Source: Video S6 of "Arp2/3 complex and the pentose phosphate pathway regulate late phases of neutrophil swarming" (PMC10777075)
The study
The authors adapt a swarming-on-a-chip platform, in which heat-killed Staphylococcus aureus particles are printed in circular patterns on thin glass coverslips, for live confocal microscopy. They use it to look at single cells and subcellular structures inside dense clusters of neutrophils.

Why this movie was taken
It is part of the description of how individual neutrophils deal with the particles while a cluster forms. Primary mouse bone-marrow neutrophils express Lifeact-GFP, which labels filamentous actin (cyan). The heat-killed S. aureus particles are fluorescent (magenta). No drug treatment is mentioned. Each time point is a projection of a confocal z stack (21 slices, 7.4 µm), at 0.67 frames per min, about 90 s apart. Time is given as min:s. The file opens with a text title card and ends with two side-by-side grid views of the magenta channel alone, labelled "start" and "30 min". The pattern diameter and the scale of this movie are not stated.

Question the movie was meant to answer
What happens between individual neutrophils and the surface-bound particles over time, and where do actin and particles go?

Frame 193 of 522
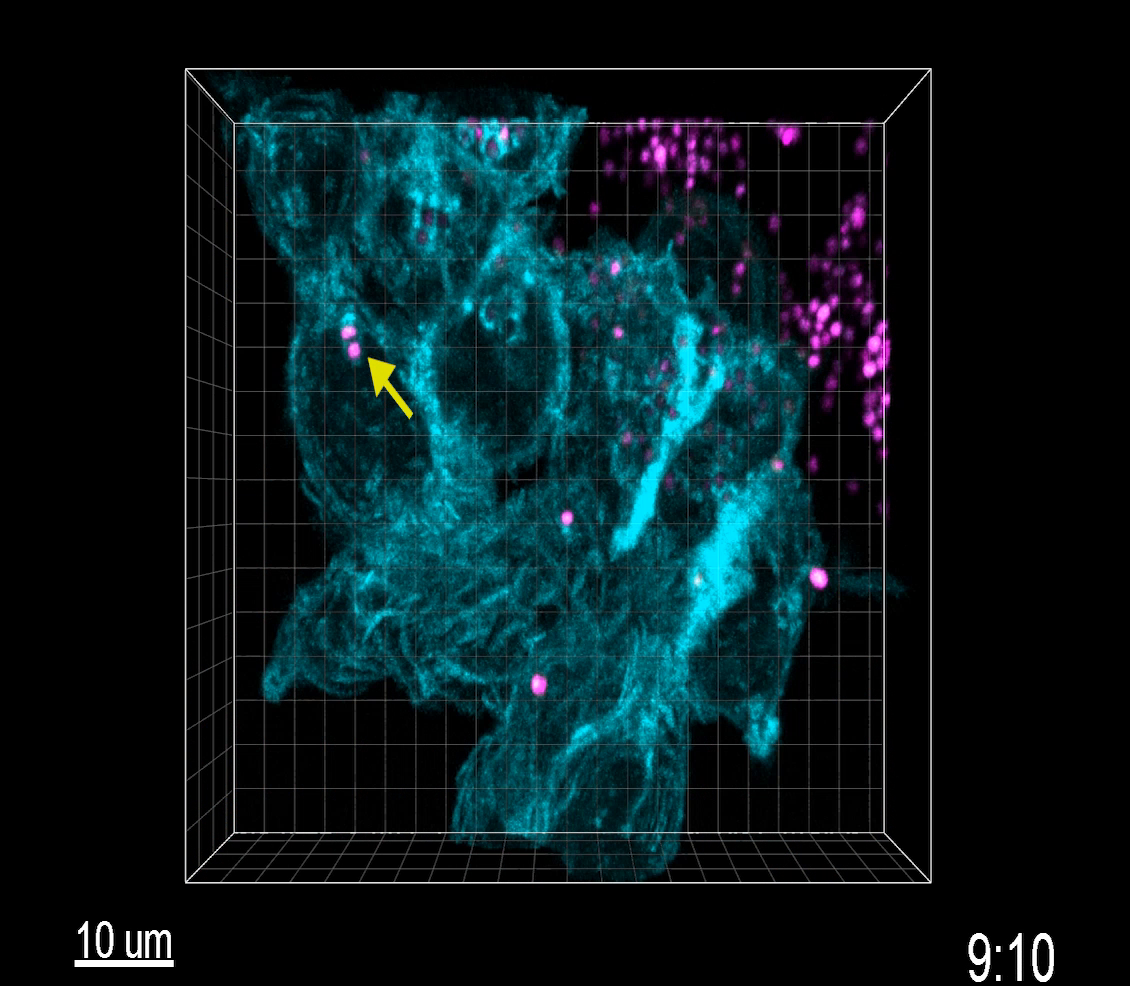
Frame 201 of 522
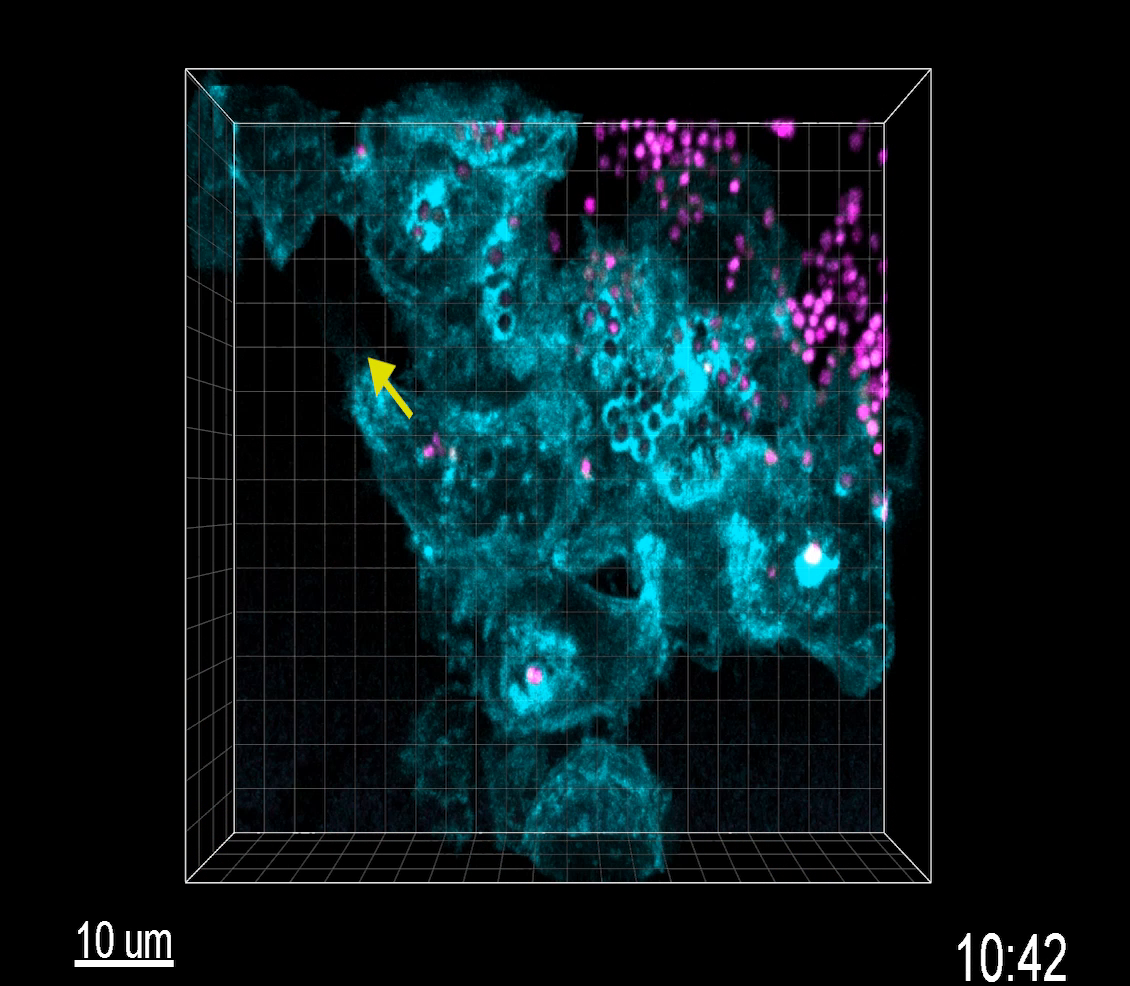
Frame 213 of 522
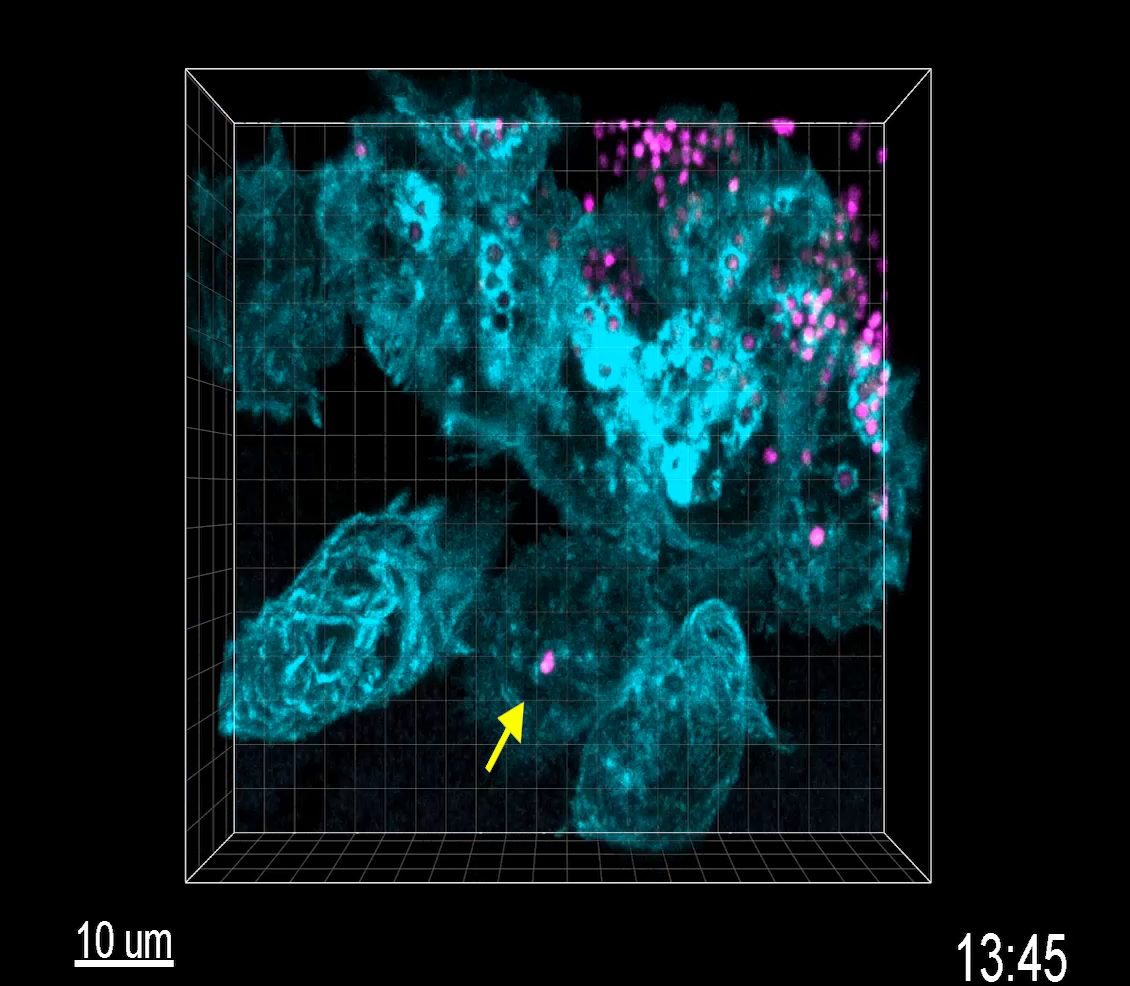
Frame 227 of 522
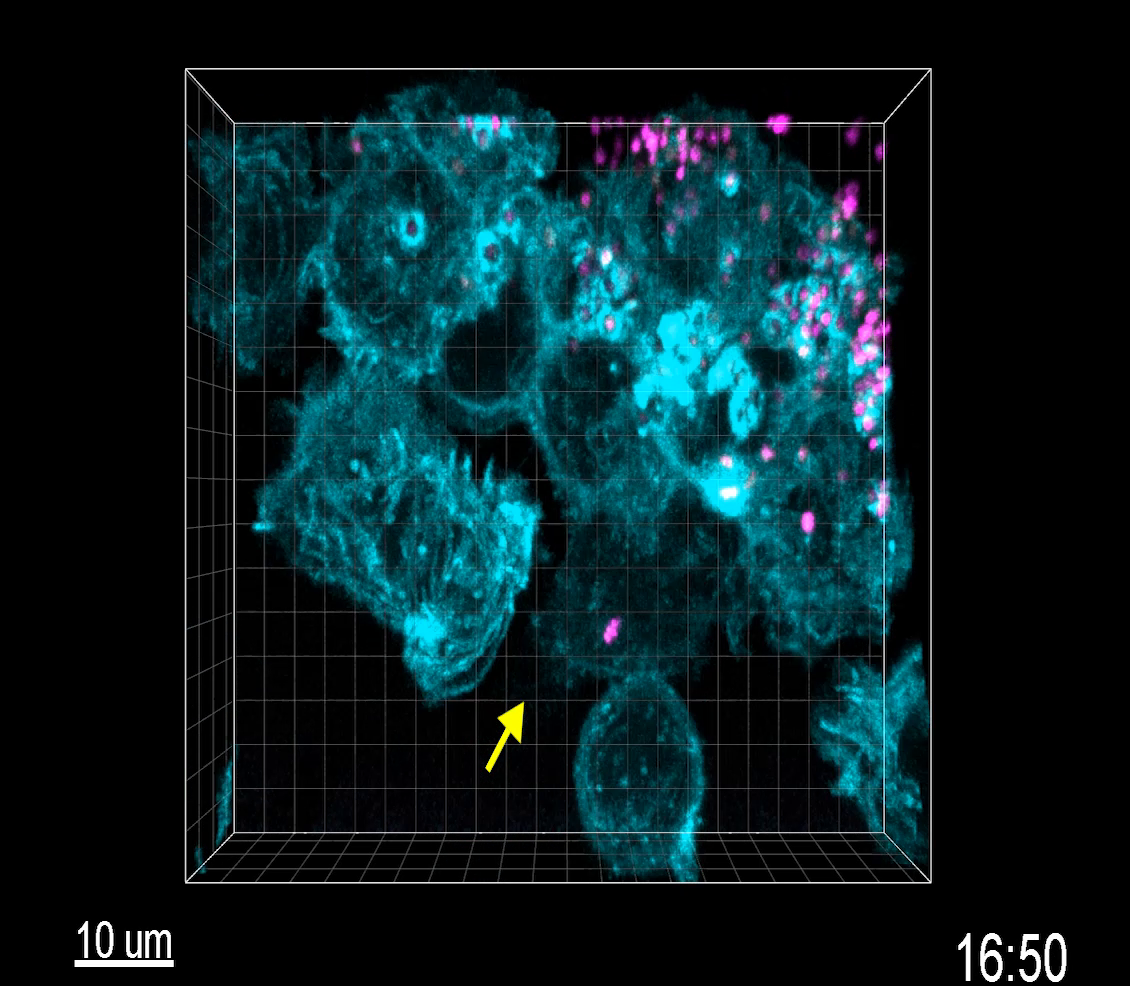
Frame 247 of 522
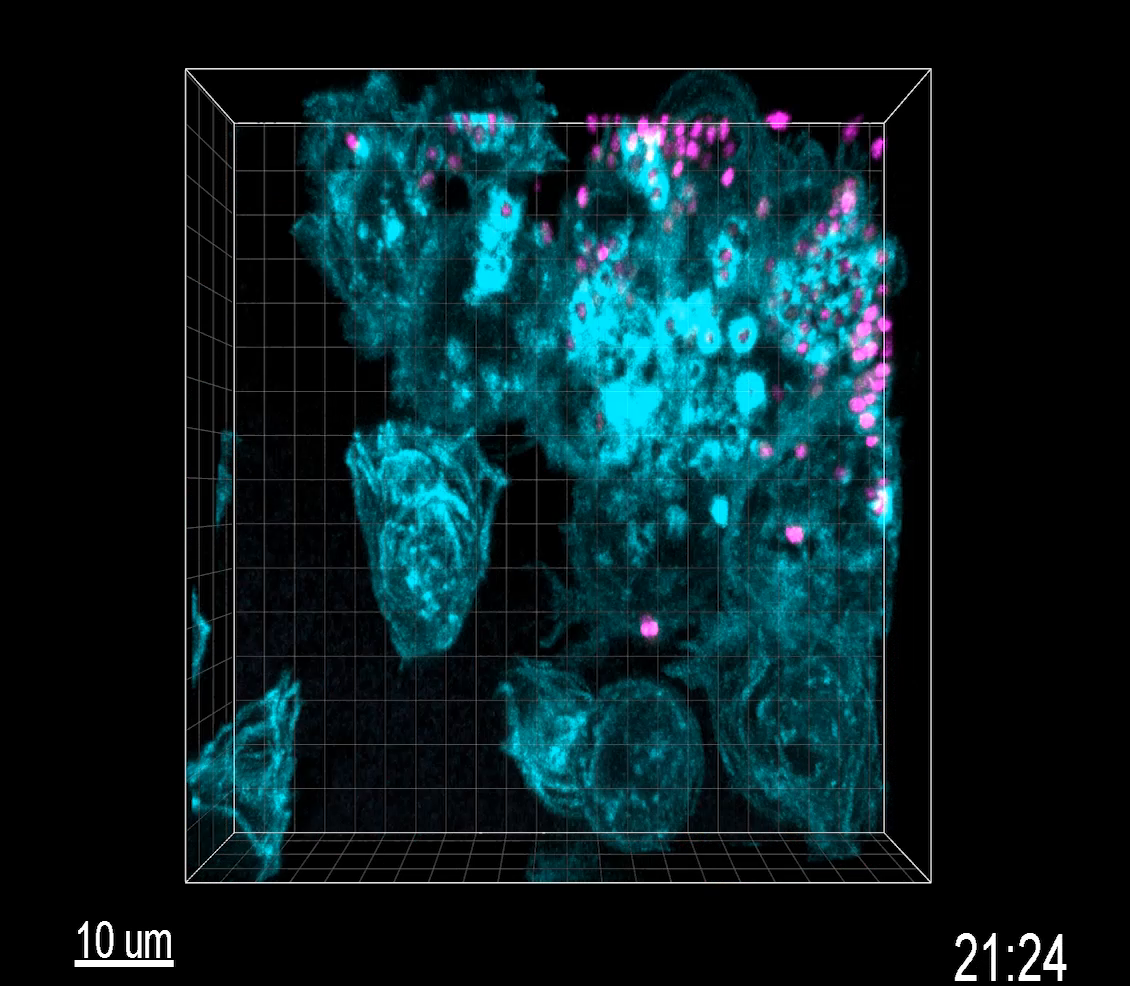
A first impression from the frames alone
Two fates: carried targets stay bright without actin, caged targets fade within lasting actin. Seen: some outlying particles gain Lifeact briefly, shift, lose the coat and stay bright, and one clump is still bright about 50 min after it began moving with a cell. Crowded groups do the reverse, with persistent actin and fading in place. Inference: target spacing or attachment may decide whether a neutrophil completes uptake or holds a stalled, degradative cup. The dim-in-place fate then need not be simple phagosome maturation. Few isolated targets could be followed, and the clump may have been surface-bound for much of the time.

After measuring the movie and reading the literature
Spacing does not decide which bacteria stay bright
In this one movie, 2 of 6 outlying targets ride with neutrophils and stay bright while one crowded patch (45 of 45 bacteria) dims inside actin rings, but other outliers fade or vanish, many crowded bacteria stay visible, and crowding goes with longer-lasting actin but not with loss of label.

The first reader proposed that isolated bacteria are carried off bright while crowded ones fade inside lasting actin. The decisive evidence is against a rule of that kind: only 2 of 6 outlying targets stay bright, and in two other crowded patches 15 of 35 and 8 of 21 particles never fall below 30%. Attachment strength, cup closure and the cause of dimming could not be tested.

Both example events are real. The bottom clump gains a strong actin coat at t7-8, loses it, and travels with a cell until t43, saturated on the display. Figure 5E shows this event and draws the particle high inside the cell. A second large object does something similar with less movement. My own depth test, based on frames focused too high, is weak: the clump resisted mild defocus even before any cell coated it.

The other four outliers gain a coat and then dim, vanish or become untraceable; only one shows clear gradual dimming. Links after t6 are uncertain. The two bright survivors are larger than the single outliers, so size and saturation are confounded with isolation.

The crowded example is one patch: 45 of 45 particles fade about 6 min after actin arrives, and dark-centred actin rings stay. Bleaching or focus cannot cause it, because neighbouring patches in the same frames stay bright. Figure S4 shows a comparable sequence, with particle signal nearly gone while an actin honeycomb remains, though the text does not discuss it.

Across 148 particles, spacing does not predict label loss once that patch is set aside (rho -0.04). Spacing does go with longer actin (rho 0.42 outside the patch), which favours half of the first reader's observation, although crowded neighbours' rings leak into each measurement. Time of actin arrival relates to fading at rho 0.66 overall but only 0.24-0.43 outside the central patch, and inconsistently within patches. Particles sharing a cell are not independent, so these values describe one movie.

The simplest account is ordinary uptake, staggered in time and varying between cells or targets. The paper already shows the carried particle, actin cups, particle decline and the honeycomb; what it lacks is the comparison. Published work treats lift-off from a surface, clearance of phagosomal actin before lysosome fusion and aggregate size, none of which settles the contrast. An outside-only stain, a second stable label and unsaturated stacks at controlled spacing would.

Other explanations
(a) Spacing or attachment chooses between completed uptake and a stalled degradative cup (about 12%). FOR: longer actin around crowded targets (rho 0.42 outside central), central patch. AGAINST: label loss does not follow spacing (rho -0.04); outliers fade; other crowded patches persist. Attachment and cup closure were not tested.
(b) Larger aggregates on a saturated display look permanently bright (about 20%, compatible with the best reading). FOR: size and saturation, several lobes late. AGAINST: n=2 vs 2 singles; thresholded area does not fall steadily.
(c) Focus, bleaching or drift makes the central fade (under 5%). FOR: such frames exist. AGAINST: right and top patches in the same frames stay bright.
(d) The clump stayed on the glass (about 5%). AGAINST: it travels across the field to t43, and Figure 5E draws it raised inside the cell up to 26 min. The focus test adds only weak support.
(e) Central particles were lifted off, leaving empty rings (about 8% as sole cause). AGAINST: faint signal remains in place at t5-t7. Not excluded for individual particles.

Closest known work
PMC10777075 (source, opened) is nearest: same carried particle (5E), same actin rings with HKSA loss (5A-C, S4). It lacks the contrast and any per-particle measurement; what is left as new is only that, in one movie, label loss does not follow spacing outside one patch, while actin persistence does, with a confound.
PMC3791455 (opened, passages): macrophages lift surface-bound E. coli by filopodium and lamellipodium, then engulf; same lift-off step, different cell and bacterium, no label loss.
PMC7744523 (opened, passages): phagosomal F-actin must clear before lysosome fusion; same actin-coat variable, HL60 macrophage-like cells and fungal targets. It predicts delayed maturation under lasting actin and so does not explain quick dimming.
PMC7568703 (opened, passages): larger bacterial aggregates are less often phagocytosed by a neutrophil; size matters, but aggregates are much larger.
PMC13649258 (abstract only): DNase activity at macrophage cups before closure; not measured here.

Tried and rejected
Tests run: spacing vs fade, with and without the central patch, two cut-offs; onset vs fade at three actin thresholds, within patches; actin persistence vs spacing; high-focus depth test, weakened by its own t6 control. Measurements against my reading: longer actin around crowded targets; onset effect small and unstable outside the central patch; depth test not clean. Tests that cannot be run: inside/outside stain, second label, varied attachment, unsaturated raw stacks, per-cell replication. Fixed-position intensities without drift correction gave false losses and were replaced. Focus excursions t1, t6, t19-21, t30, t37 were excluded from fade timing; grid and arrows were masked, imperfectly. End panels: total red 15105 to 6121 units with 84 vs 80 objects, suggesting dimming as well as removal; panel scaling unknown. Searches covered open titles and abstracts only and found no report of this contrast.

